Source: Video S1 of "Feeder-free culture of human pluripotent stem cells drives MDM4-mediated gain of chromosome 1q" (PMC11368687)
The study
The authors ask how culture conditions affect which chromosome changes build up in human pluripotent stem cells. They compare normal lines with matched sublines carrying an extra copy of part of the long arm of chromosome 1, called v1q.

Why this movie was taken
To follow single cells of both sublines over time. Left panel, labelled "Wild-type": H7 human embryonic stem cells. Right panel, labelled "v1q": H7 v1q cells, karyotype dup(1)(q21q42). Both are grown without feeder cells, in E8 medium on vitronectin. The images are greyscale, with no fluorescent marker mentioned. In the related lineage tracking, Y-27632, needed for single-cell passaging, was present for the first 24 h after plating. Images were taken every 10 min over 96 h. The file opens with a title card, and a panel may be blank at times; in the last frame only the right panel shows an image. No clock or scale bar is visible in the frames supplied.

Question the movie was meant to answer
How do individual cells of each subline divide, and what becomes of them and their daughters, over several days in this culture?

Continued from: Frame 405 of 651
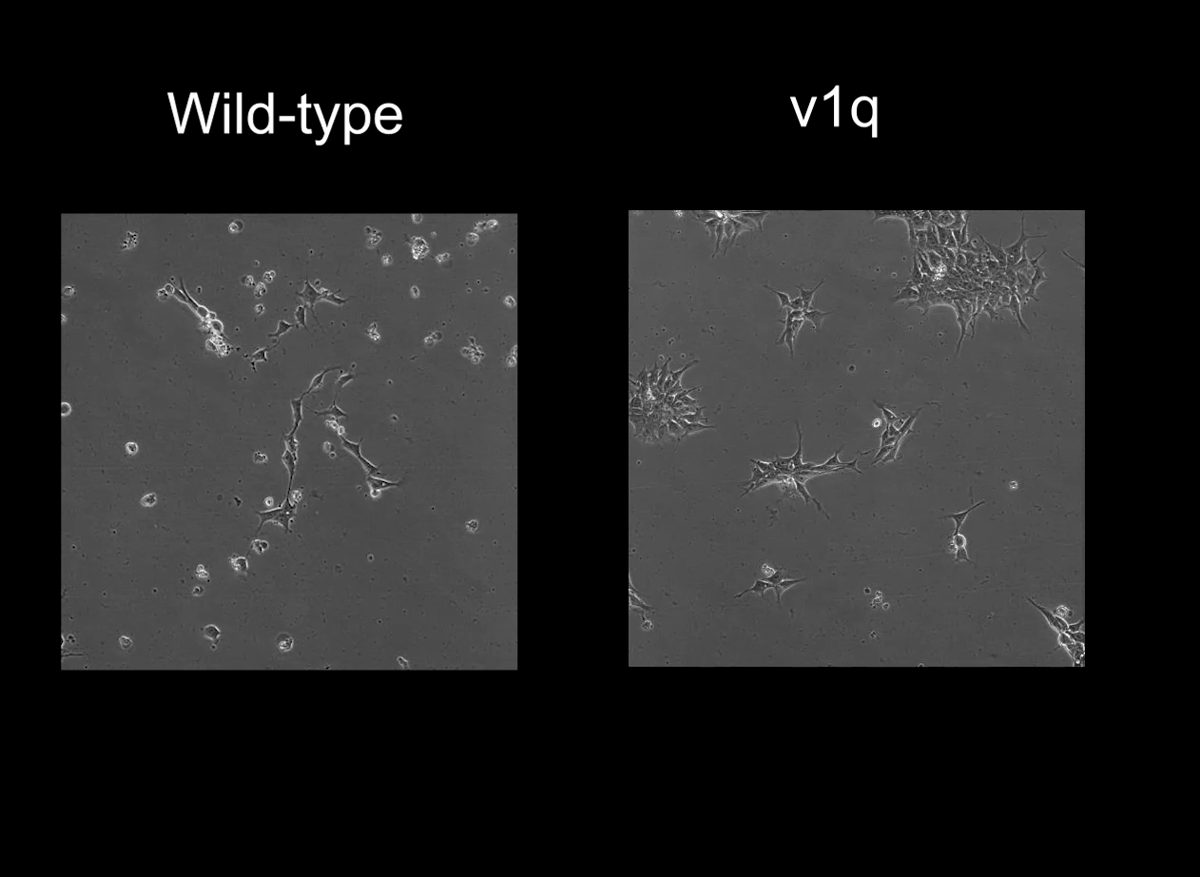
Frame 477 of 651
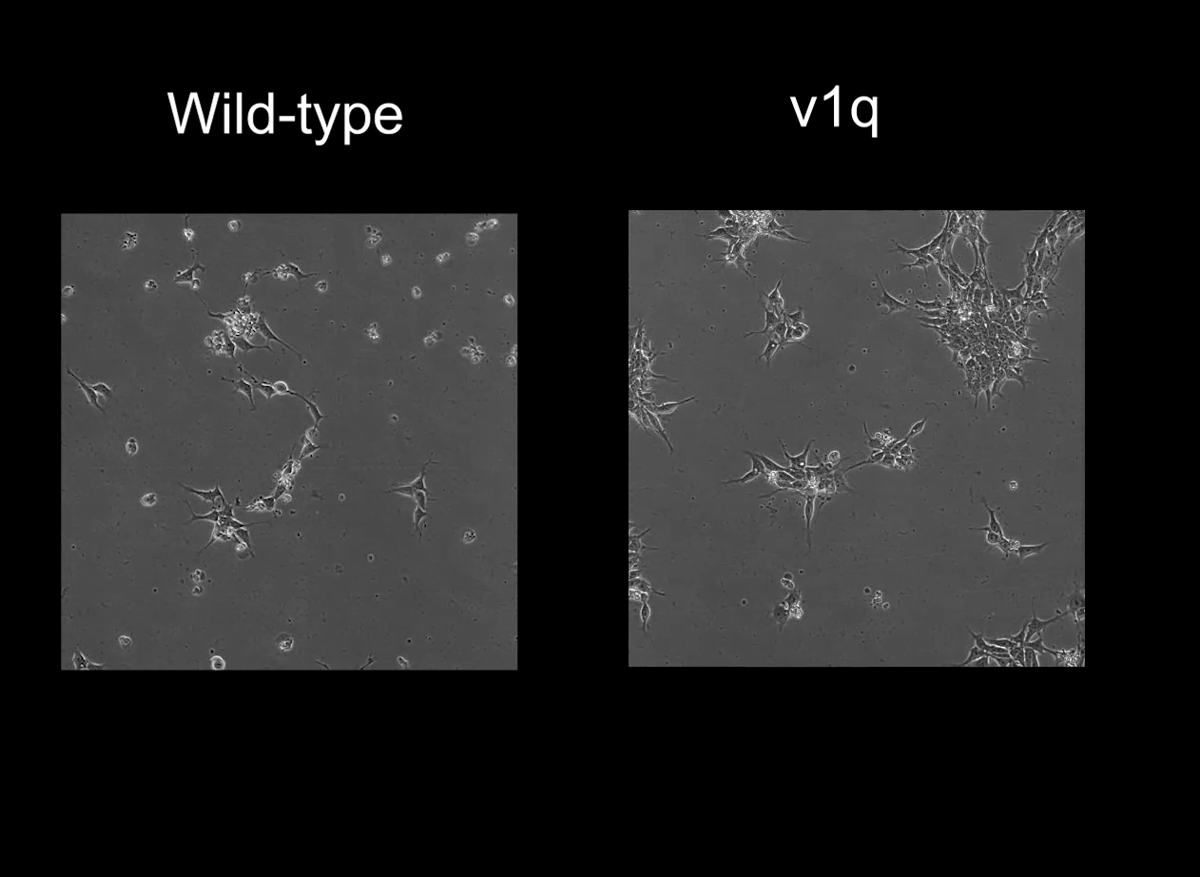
Wild-type cells are still dividing and crawling, but they reshuffle rather than build a lasting colony. Over about 12 h, their chains join into one long strand and break again. A small fragment leaves it and stays apart as a separate group, while the lower end draws into a star-shaped cluster. A smooth, bright, round cell gives way to spread cells, consistent with mitosis, but new granular material within the strand suggests continuing death. Cells also enter from the left edge, so not every gain is a birth. Near the top, crawling cells sweep old granular bodies into a cluster, so its bright core is partly collected debris rather than fresh death, and counts of remnants are unreliable.

The largest v1q colony advances and opens a gap between two arms, so its cells pull while staying connected. The left-edge rosette largely moves out of view. Bright granular cells within the central cluster, and a small lower group that balls up, suggest that v1q cells still suffer stress or death. Their advantage is probably a better balance of division and survival, not immunity to apoptosis.

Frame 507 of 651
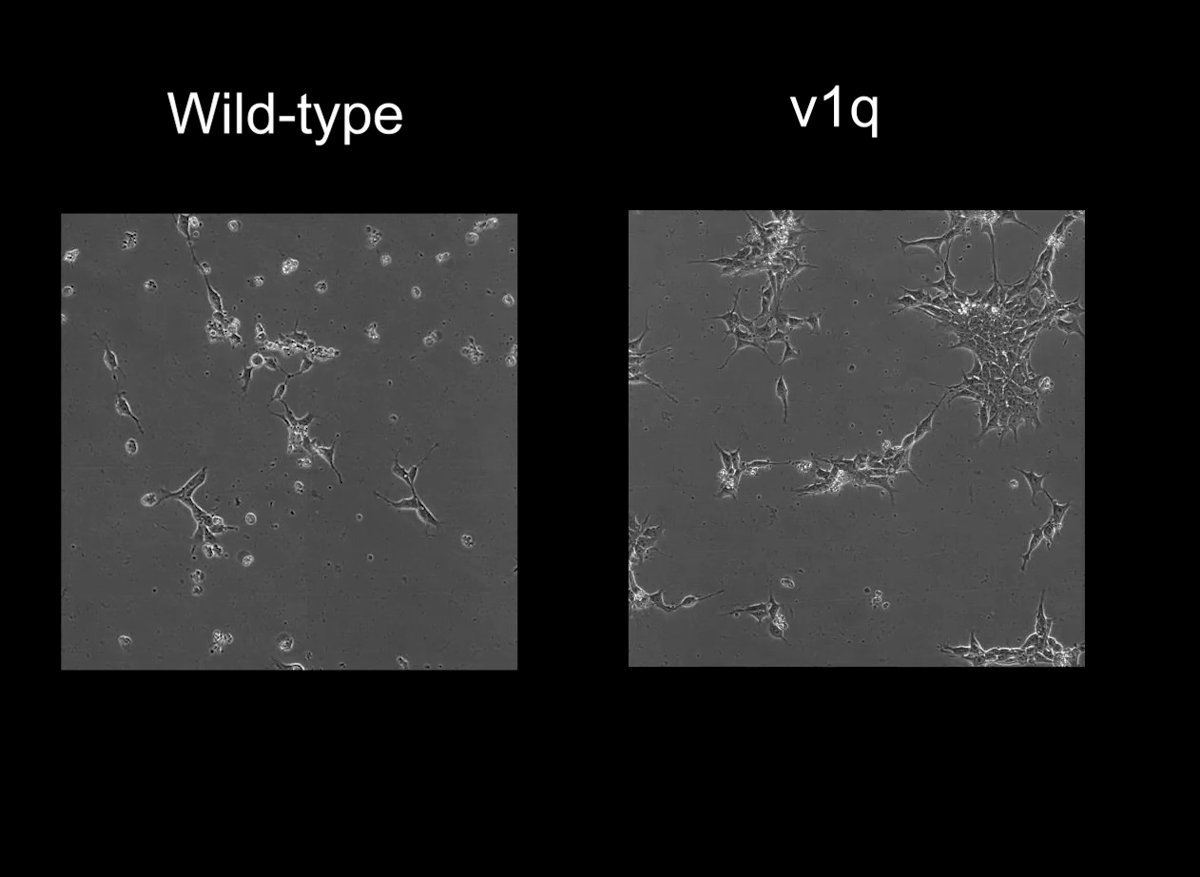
The v1q cells are now linking their colonies into a network, while wild-type cells keep breaking apart and dying. Over about 5 h, the two central v1q clusters merge and send a thin process to the largest colony, and cells then line up along it as a bridge. The upper small group likewise rejoins the edge colony after shedding a lone spindle cell. Protrusion probably makes first contact, then cadherin adhesion and actomyosin tension stretch the cells into cables. These mergers mix families, so colonies cannot be read as clones. Dying v1q cells are probably being pushed out: a granular body near the largest colony's margin ends up hanging off its edge.

The small lower v1q group respreads, so its balling up was largely reversible contraction rather than death.

In wild-type, a short upper chain gives way within 50 min to a granular body that persists, probably apoptosis. The long strand breaks, and the upper cluster spreads into a row of granular bodies with few living cells. One smooth, round cell beside it may be in mitosis.

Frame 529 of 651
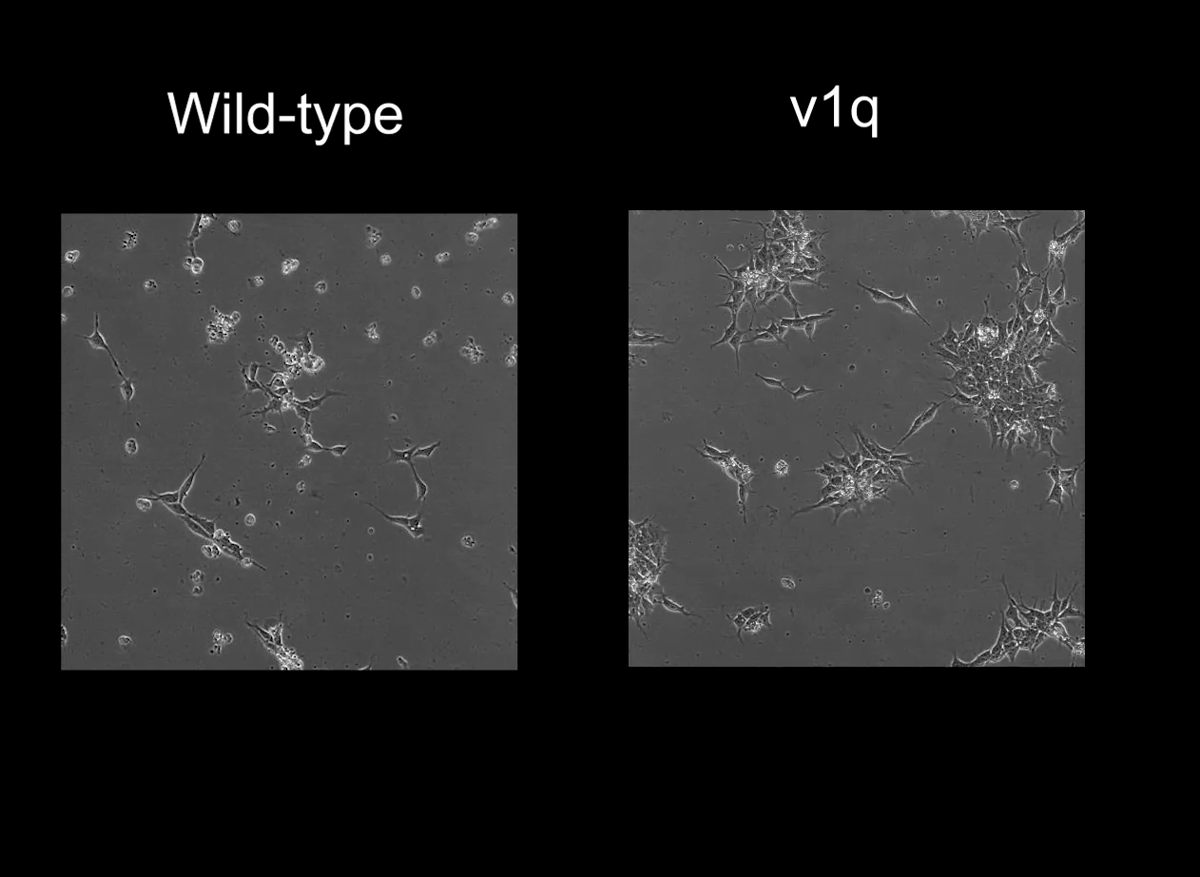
Another v1q cell divides while lone. The isolated spindle below the upper colony shortens, becomes two touching bright spheres, and within about 30 min its daughters have respread, still joined. Integrin adhesions are probably rebuilding as mitotic cortical tension falls. Both daughters are alive when last seen, as in the earlier lone v1q divisions, so the protection of a colony cannot be the whole of their advantage. Wild-type cells also divide alone, so the contrast lies more in what happens to the daughters.

I overstated the v1q network: over these roughly 3.7 h, the left link breaks, the bridge thins to about one cell, and the central cluster pulls into a star. A spindle-shaped cell or pair also leaves the largest colony. That colony spreads back around its marginal granular body, weakening my idea of expulsion.

Wild-type cells divide within groups as well: a bright, round cell at the lower end of the central chain gives way to linked, spread cells. Survivors regroup around clumped remnants, while the upper strand breaks and leaves granular bodies stranded. Their deficit therefore still looks more like poor survival than an inability to divide.

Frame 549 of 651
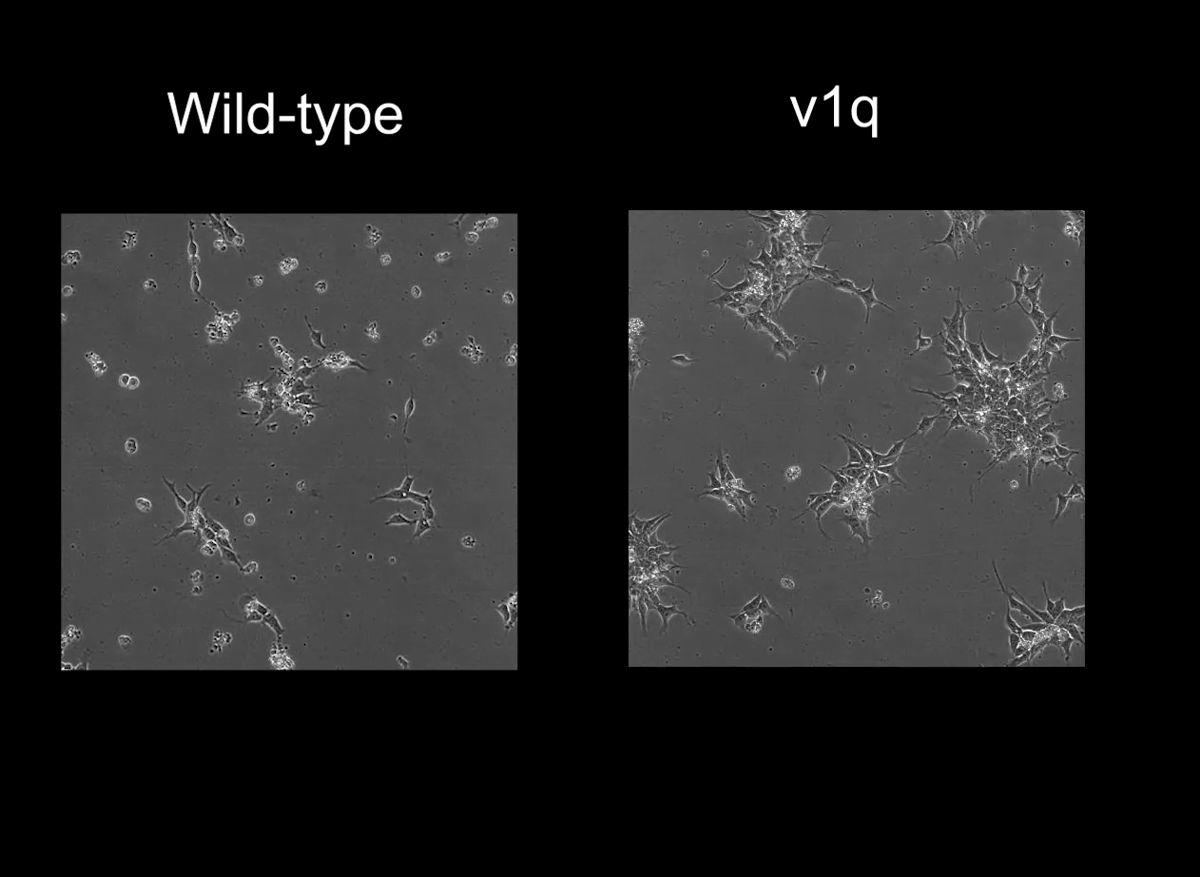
The v1q daughters born away from any colony have both survived, while a wild-type family loses two newborn cells. Over about 3.3 h the v1q sisters lose contact and crawl off in opposite directions, so this division has yielded two independently viable cells, at least so far.

In the linked wild-type pair toward the left edge, the upper cell rounds into a sphere, splits, and its two daughters spread into long, healthy-looking cells still in contact with the lower neighbour. About two hours after the split both daughters collapse together into granular blebs; in the same interval the lower neighbour rounds up, and 20 min later it is a smooth doublet, dividing in its turn. Death after an apparently normal mitosis is therefore directly visible, and its near-simultaneous onset in both sisters suggests damage or stress inherited from their mother, though a shared local insult is possible.

v1q links again prove temporary. A migrating spindle group bridges the upper and largest colonies for about an hour, then snaps back to the upper one, leaving a single cell behind; the cable to the edge colony also parts. Traction probably outpulls these narrow junctions. Wild-type survivors likewise contract into compact groups.

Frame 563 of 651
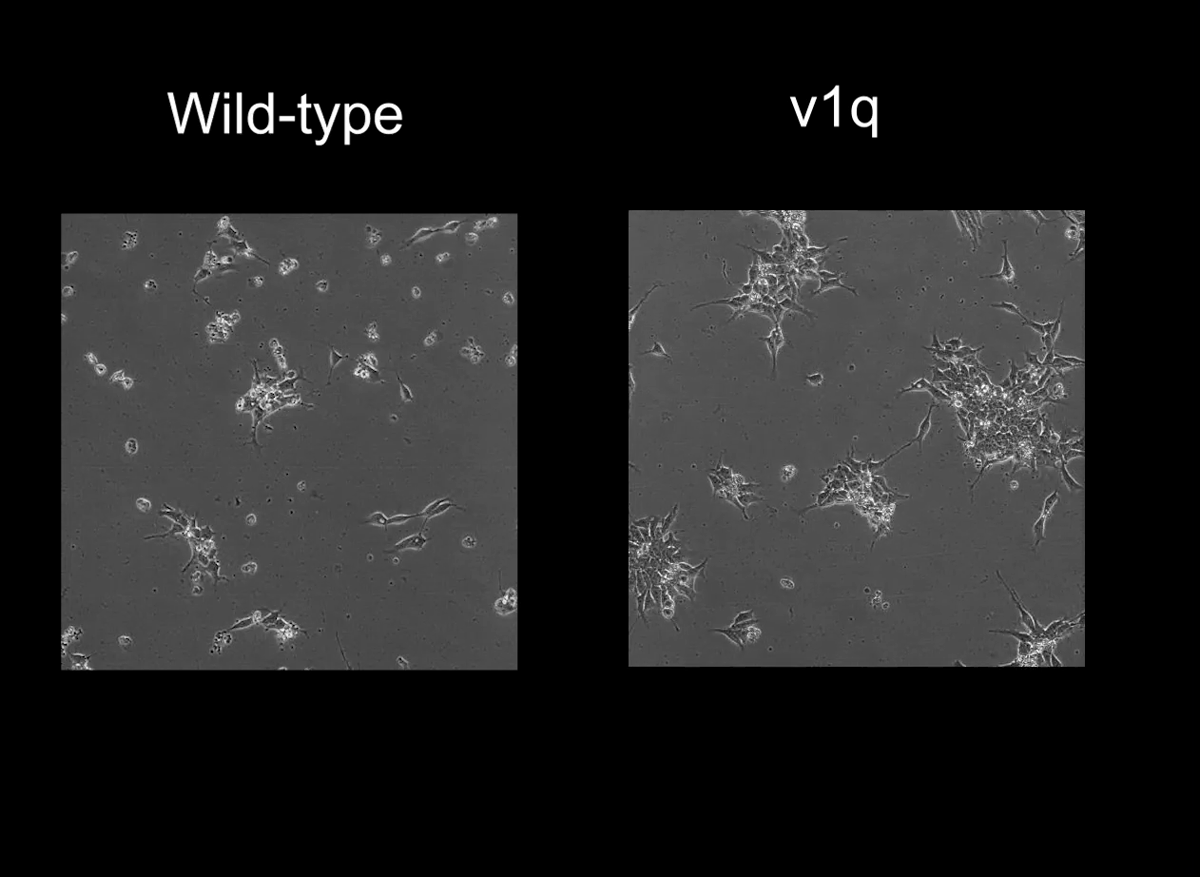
The wild-type family near the left edge now loses its second pair of newborn cells. Within about 20 min the smooth doublet flattens into two linked cells, as expected after mitosis, yet by about an hour after the split both have blebbed into granular bodies beside their two granular cousins, and all four then stay in place without respreading. Two divisions have thus produced no survivors. Mitotic or replication damage carried by the lineage is a plausible cause, but nothing here reports it. Other wild-type cells remain viable: the group at lower right elongates into parallel spindles.

Among v1q cells, the single cell left between the colonies crawls into the largest one, adding to it without division. The bridge to the central cluster breaks and re-forms within about an hour. A bright, round cell or pair in the colony's upper arm gives way to spread cells, possibly mitosis, while the arm's tip cell breaks free. One isolated v1q sister repeatedly rounds and respreads, so its survival is less certain.

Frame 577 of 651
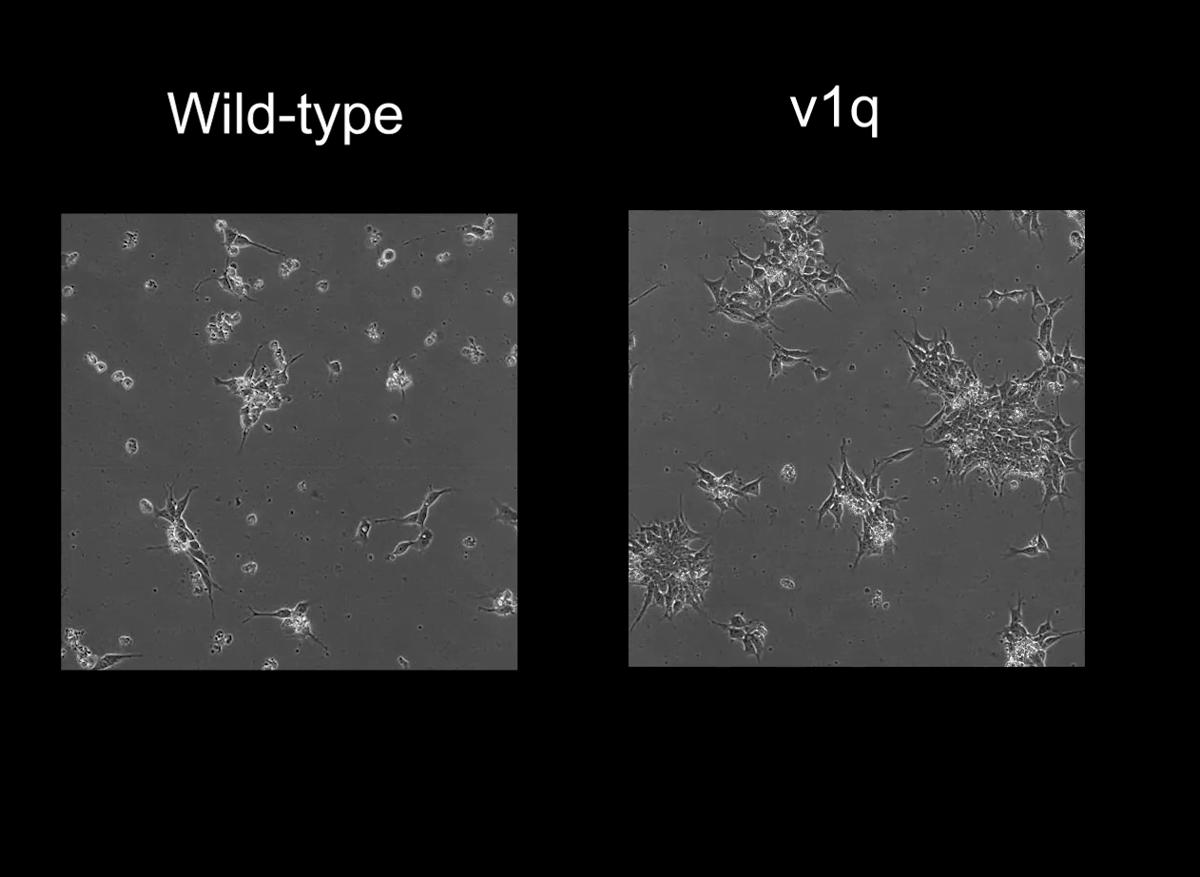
The v1q cells keep dividing and rejoining while the wild-type survivors mostly hold on. Over about 2.3 h, the v1q bridge between the central cluster and the largest colony breaks, and its cell rounds up bright on a thin retraction fibre. Within about 20 min it is two touching spheres, and 20 min later two linked spindles span the gap: a completed mitosis by a cell that had just lost its neighbours, whose daughters at once reconnect the colonies. The lone cell below the upper colony, probably the sister whose survival looked doubtful, spreads and is contacted by a chain from that colony. Another lone cell compacts, then appears within a chain on the right arm.

Near the bottom, a wild-type group balls up, but live cells spread from it again within about 40 min: contraction here was not death. A migrating spindle merges with a granular clump, leaving its fate unclear. Near the upper edge, one cell rounds brightly after its long tether thins and parts, either entering mitosis or recoiling. The granular bodies at the left edge never respread, strengthening the death call.

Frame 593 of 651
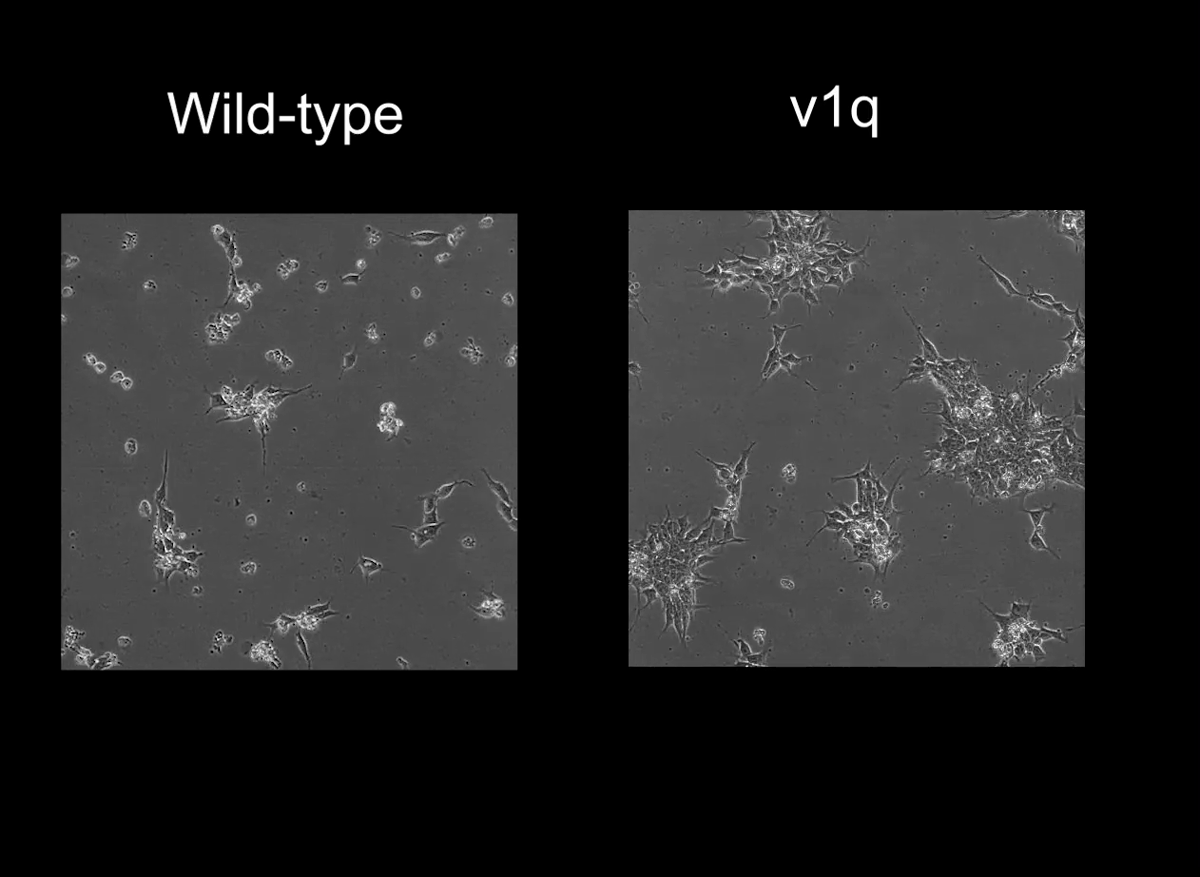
The wild-type cells complete a division while another cell collapses, and the v1q cells keep trading neighbours without obvious loss. The wild-type cell that rounded near the upper edge becomes a doublet within about 20 min and then two linked, elongated cells, so it had been entering mitosis; within about two hours the sisters part, one joining a neighbour. The wild-type spindle that merged with the granular clump was still alive: it stretches through the clump for at least 50 min, then collapses within about 30 min into a blebbing mass that has not respread 50 min later. Apoptosis and strong cortical contraction would both fit, since earlier clumps recovered. The central wild-type cluster pulls away from a string of granular bodies and leaves them in place, so living cells drag themselves off dead ones. A lone cell touches that cluster for about 30 min, then crawls off, so contact does not guarantee lasting adhesion.

A small v1q group stretches toward the left-edge colony and fuses with it as an arm, enlarging it by migration. The bridge to the central cluster is drawn back in, and the group below the upper colony also loses its link. Bright, round cells within the central cluster could be in mitosis, but no completed division is clear.

